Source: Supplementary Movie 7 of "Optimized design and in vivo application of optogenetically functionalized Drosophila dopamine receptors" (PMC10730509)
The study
The authors build light-activated versions of two Drosophila dopamine receptors by putting receptor parts into bovine rhodopsin, and test their signalling in cultured cells, in fly neurons and in behaviour.

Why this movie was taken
It tests the redesigned (V2) light-activated Dop1R1 receptor in the mushroom body of a partly dissected, live third-instar larval brain. H24-Gal4 drives optoDop1R1V2 and the fluorescent cAMP sensor Gflamp1 (brighter when cAMP rises) in Kenyon cells. The field is described as the soma and medial lobe region; neither is labelled in the frames. Single confocal panel, 128 x 128 pixels, shown in false colour (dark blue low, through purple and red to yellow high). By the methods, imaging is at about 7.5 frames/s for 600 frames, and a 470 nm LED is on for 10 s after about 100 baseline frames (roughly 13 s). The printed clock, evidently in seconds, runs from 0.00 to 77.74. Scale bar length not stated; retinal feeding is not stated for this movie.

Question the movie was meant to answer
Does the Gflamp1 signal change around the blue light stimulus, and if so where, when and for how long?

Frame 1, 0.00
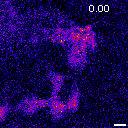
Kenyon cells, the intrinsic neurons of the mushroom body, bring odour information from the calyx through the peduncle into the vertical and medial lobes, where dopaminergic neurons signal reward or punishment. In other work, dopamine acting on Dop1R1 in these cells engages Gs and adenylyl cyclase, and the resulting cAMP activates PKA to change Kenyon cell output synapses during learning. Here optoDop1R1V2 replaces dopamine with light: a rhodopsin core with retinal should absorb blue photons and drive Dop1R1-type coupling, while Gflamp1 in the same neurons reports the cAMP produced.

The Kenyon cells are now at baseline, about 13 s before the expected LED onset. Gflamp1 is dim and grainy but clearly above background in a broad domain, probably somata and perhaps calyx, and in a slender branched domain that fits axons dividing near the lobes, with an arm probably forming the medial lobe. The brighter patches at the branch point and in the broad domain may reflect denser neurites or more sensor rather than higher cAMP, since one intensity frame cannot separate these. Resting cAMP probably reflects a balance of cyclase and phosphodiesterase activity, although the imaging laser could already activate some receptor.

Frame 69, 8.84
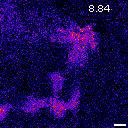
The Kenyon cells show no spontaneous cAMP rise through these roughly 9 s, still before light onset. Gflamp1 instead sags slightly, by about 4 to 5% per 10 s, in both the broad domain of probable somata and calyx and the branched axon domain, and individual grains flicker without any rise that persists or spreads along the neurites. So no dopamine-like event large enough to show above the noise occurs, and cyclase and phosphodiesterase activity are probably close to balance.

The sag is shared by somata and axons, while the fainter tissue beside the cells changes less, so it is probably bleaching of the sensor under the imaging laser rather than cAMP clearance. Scanning is therefore not driving an obvious cAMP rise through optoDop1R1V2, although bleaching could mask a slow one and receptor activation already at a plateau would look the same. The axon branches hold their position. Any later slow decline must be compared with this bleaching before it is read as cAMP breakdown.

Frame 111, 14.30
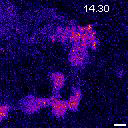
The Kenyon cells switch from their resting Gflamp1 level to a brighter one in a single step. "Light on" is printed from 12.87 to 13.52, the signal is still at baseline at 14.04, and at 14.17 every compartment is brighter together. The axon branch point and arms gain about 35 to 50%, the smoother probable calyx about 23% and the probable somata about 14%.

Light-activated optoDop1R1V2 probably engaged Gs and adenylyl cyclase, most effectively in the axons, where receptor or cyclase may be denser or the membrane-to-volume ratio higher. The rise is complete within one 0.13 s frame, faster than Gflamp1 itself binds cAMP (association half-time 0.20 s; PMC9468011). Imaging was therefore probably interrupted during the LED pulse, as the companion bPAC movie also suggests by brightening partway through a frame. The true climb and any spread between compartments would then be hidden.

The neighbouring faint tissue stays level and the dark surroundings do not brighten, which argues against LED bleed-through. The tissue jumps slightly at the same frame, so some focus change remains possible, but it would have to raise all Kenyon cell compartments at once.

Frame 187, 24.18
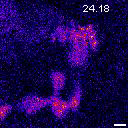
The Kenyon cells are already coming down from the peak. In the axon branch point and arms, Gflamp1 slips from about 41% above its pre-light level just after the step to about 33% by 24.18. The probable calyx goes from 23 to 15%, and the probable somata from 14 to 10%. All compartments fall together, and no wave travels between them.

A decline with no further climb fits cAMP synthesis that has already passed its maximum, with phosphodiesterase breakdown slightly ahead. The fall is no faster than the sag before the light, however, so sensor bleaching could account for most of it. By the printed clock the 10 s pulse should end near 23, yet no compartment drops there and the background does not change. That argues against direct LED excitation of Gflamp1. It also fits a pulse that was already over when imaging resumed at 14.17, in which case the cells have been in the dark, apart from the imaging laser, for this whole interval. A signal this persistent after light would then reflect cAMP or receptor activity that outlives the stimulus.

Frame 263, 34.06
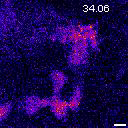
The Kenyon cells continue a slow, smooth decline. Gflamp1 in the axon branch point and arms falls from about 33 to 26% above its pre-light level by 34.06, and the probable calyx and somata fall in parallel to about 12 and 7%. More than half of the axonal rise is therefore still present 20 s of recorded time after it appeared.

In other work Gflamp1 releases cAMP in about a tenth of a second (PMC9468011), so slow unbinding cannot hold the signal up. Either cAMP is cleared slowly, or optoDop1R1V2 stays partly active after the pulse, since light-activated bovine rhodopsin can persist for minutes without efficient shut-off, and cyclase nearly keeps pace with phosphodiesterase. The imaging laser might also sustain it. Saturation is an unlikely reason for the slow fall, because in adult Kenyon cells forskolin drives this sensor up by about 250% (PMC9468011). Bleaching contributes an unknown share of the decline. A focus shift at onset could leave a lasting offset, but it would not explain why the axons keep a larger excess than the somata by itself unless the optical section favoured them.

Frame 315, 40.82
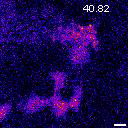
The Kenyon cells have now lost about half of the axonal rise, some 27 s of recorded time after it appeared. Gflamp1 in the axon branch point and arms is about 21% above its pre-light level at 40.82, down from 26% at 34.06. The probable calyx is about 9% and the probable somata about 5% above theirs. Small dips in the stalk come and go with the grain, so no single compartment starts to clear first.

If this is cAMP, phosphodiesterases, probably including Dunce, are outpacing a cyclase drive that is fading as optoDop1R1V2 or Gs activity wanes. But the fall continues at roughly the rate of bleaching seen before the light, and bleaching alone would make a constant cAMP level look like this. The ratio of axonal to somatic signal is less exposed to bleaching if both compartments bleach alike. It has shrunk from about 24 to 16% above its pre-light value, which points to some real relaxation in the axons. Any PKA activation that follows is not measured here.

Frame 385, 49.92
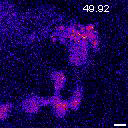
The Kenyon cells keep sliding back toward their resting signal. By 49.92 Gflamp1 in the axon branch point and arms is about 16% above its pre-light level, from 21% at 40.82. The probable calyx is about 6% above and the probable somata are nearly back, at about 2%. The probable medial arm looks weak in single frames because of grain, but averaged over seconds it is declining with the rest of the axons, to about 12% above its starting level.

A return spread over tens of seconds fits cAMP clearance slowed by lingering optoDop1R1V2 or Gs activity, with bleaching added on top. The somata reaching their starting level does not by itself mean their cAMP is back to rest. If bleaching has continued at its pre-light pace, they would still hold some excess. The tissue also creeps slowly in one direction, by a fraction of an arm's width, too little and too steadily to explain the original step.

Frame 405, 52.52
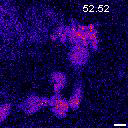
The Kenyon cells change little over these 2.6 s, and the slow decline is barely detectable across so short a span. Gflamp1 in the axon branch point and arms is about 15% above its pre-light level at 52.52, with the probable calyx about 5% above and the probable somata almost level with their start. The fainter tissue beside the broad domain varies only with the grain, so there is no sign of cAMP spreading into a new region.

So short an interval adds little on turnover. It does show no abrupt shut-off of optoDop1R1V2 signalling, if that is what sustains the remaining axonal excess. A gradual fall is what a slowly decaying receptor or slow clearance would give, and bleaching would look similar.

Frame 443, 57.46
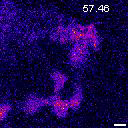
The Kenyon cells continue their slow decline, though these 5 s alone hardly exceed the noise. At 57.46 Gflamp1 in the axon branch point and arms is about 13% above its pre-light level, roughly a third of the original rise. The patch beyond the probable medial arm, perhaps the opposite lobe's tip, is similarly about 10% above, so there is no sign that it handles cAMP differently from its neighbour.

Within the broad domain, the speckled part and the smoother part next to it, probably somata and calyx neuropil, are within a few percent of their starting levels. The axons thus hold their excess longest, but they also began with the largest one. If cAMP is still raised there, lingering optoDop1R1V2 or Gs activity could be feeding it. Unequal sensor loss between compartments is a plainer alternative that this movie cannot rule out.

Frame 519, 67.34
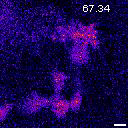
The Kenyon cells are approaching their pre-light signal. Gflamp1 in the axon branch point and arms is about 9% above it at 67.34, down from 13% at 57.46. The probable calyx is back at its starting level and the probable somata are about 2% below theirs. The link to the short side arm looks thin at 67.34 only because of grain, and the small cluster at the edge of the broad domain brightens and dims without a trend.

Somata dropping below their starting level point to sensor bleaching as a real part of the decline, because a fall of cAMP to below rest would need another cause. The axonal excess over the somata, about 24% just after the step, is now near 11%. If both compartments bleach alike, the axons have lost roughly half of their extra cAMP signal but not all of it. In other cells PKA can activate phosphodiesterases and kinases can desensitise receptors, and either could help bring the signal down.

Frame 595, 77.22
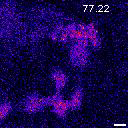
The Kenyon cells end close to their pre-light signal. At 77.22 Gflamp1 in the axon branch point and arms is only about 5% above its starting level, from 9% at 67.34, while the probable calyx and somata are about 4% below theirs. The link to the short side arm, thin at 67.34, is continuous again, so its thinning was not local cAMP clearance.

The movie therefore shows a rise near light onset, strongest in the axons, followed by a decline that takes off half of the axonal rise in about 27 s of recorded time and most of it by the end. How far cAMP itself has fallen is uncertain. A bleaching rate of 3% per 10 s, close to that before the light, would keep the corrected somata level and leave the axons still about 27% up. Phosphodiesterase clearance with waning optoDop1R1V2 activity and sensor bleaching probably both contribute. Brains without retinal or receptor, or with a cAMP-insensitive sensor, would separate them and would also test for a focus step at onset.

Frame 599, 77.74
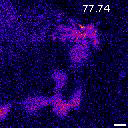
The Kenyon cells did not visibly change in this last half second. Gflamp1 stays close to its pre-light level in the axon branch point, stalk and arms, and bright specks in the broad domain of probable somata and calyx come and go between frames, far too briefly to be cAMP being made and cleared.

The recording ends with the axons only a few percent above where they began and the somata slightly below, and with the slow decline not visibly levelling off. The raw signal has thus almost recovered, but the bleaching seen before the light means that the cells' own cAMP may have returned less completely. The full duration of the response stays unknown.

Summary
Kenyon cells carry odour information from the calyx to the mushroom body lobes, where dopamine acting through Dop1R1 raises cAMP and adjusts their output. Here light on optoDop1R1V2 should replace dopamine, and Gflamp1 reports cAMP. Before the light no cAMP rise occurs, and the signal sags by about 4 to 5% per 10 s, probably through bleaching. Between 14.04 and 14.17 every Kenyon cell compartment brightens together, by about 41% on average in the axon branch point and arms, 23% in the probable calyx and 14% in the probable somata. Neighbouring faint tissue does not change.

The signal then declines smoothly. The axonal rise is halved after about 27 s of recorded time and only about 5% remains by the end, while the probable somata and calyx finish slightly below their starting level. Part of this is probably bleaching and part cAMP clearance. The step fills a single frame, quicker than the sensor binds cAMP (PMC9468011), and the tissue jumps slightly with it, so imaging was probably paused during the pulse and the true onset kinetics are hidden.

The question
Yes for the signal, only partly for its cause. Gflamp1 rises at the light stimulus, most in the axons, less in the calyx and least in the somata. The new level appears at 14.17, about 1.3 s after "light on" is first printed at 12.87. It falls from then on, reaching about +33% in the axons at 24.18, +21% at 40.82, +13% at 57.46 and +5% at 77.22. No drop marks the scheduled end of the pulse, which fits a pulse that fell within a pause in imaging. The uncorrected signal therefore lasts about a minute, and the duration of raised cAMP depends on how much bleaching is assumed. No brain without receptor or retinal is shown, so the movie alone cannot prove that optoDop1R1V2 caused a cAMP increase.

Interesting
Axons respond about three times as strongly as somata. In the companion bPAC movie, where a soluble light-activated cyclase should make cAMP directly, the pattern is reversed on the same side of the brain: the somata gain about 68% or more and the peduncle and medial lobe about 19%. Axon geometry or light access alone would therefore not easily explain the axonal bias here, and receptor or its Gs and cyclase partners may be concentrated in axons. Each movie is one brain at one focal plane, so confidence is moderate; receptor staining and forskolin as a common cyclase stimulus would test it.

The axonal excess over the somata falls from about 24 to 10%. If both bleach alike, this shows partial cAMP clearance or receptor shut-off that overall bleaching cannot explain. Confidence is moderate to low; a co-expressed inert red marker, *dunce* mutants and a cAMP-insensitive sensor would test it.

The rise is far below the roughly 250% that forskolin gives with this sensor in adult Kenyon cells (PMC9468011), so sensor saturation is an unlikely reason for the slow decline. The receptor may drive cAMP only modestly, or the peak may have passed during the pause. Confidence is low; a faster, uninterrupted recording with two-photon excitation away from the LED wavelength would tell.

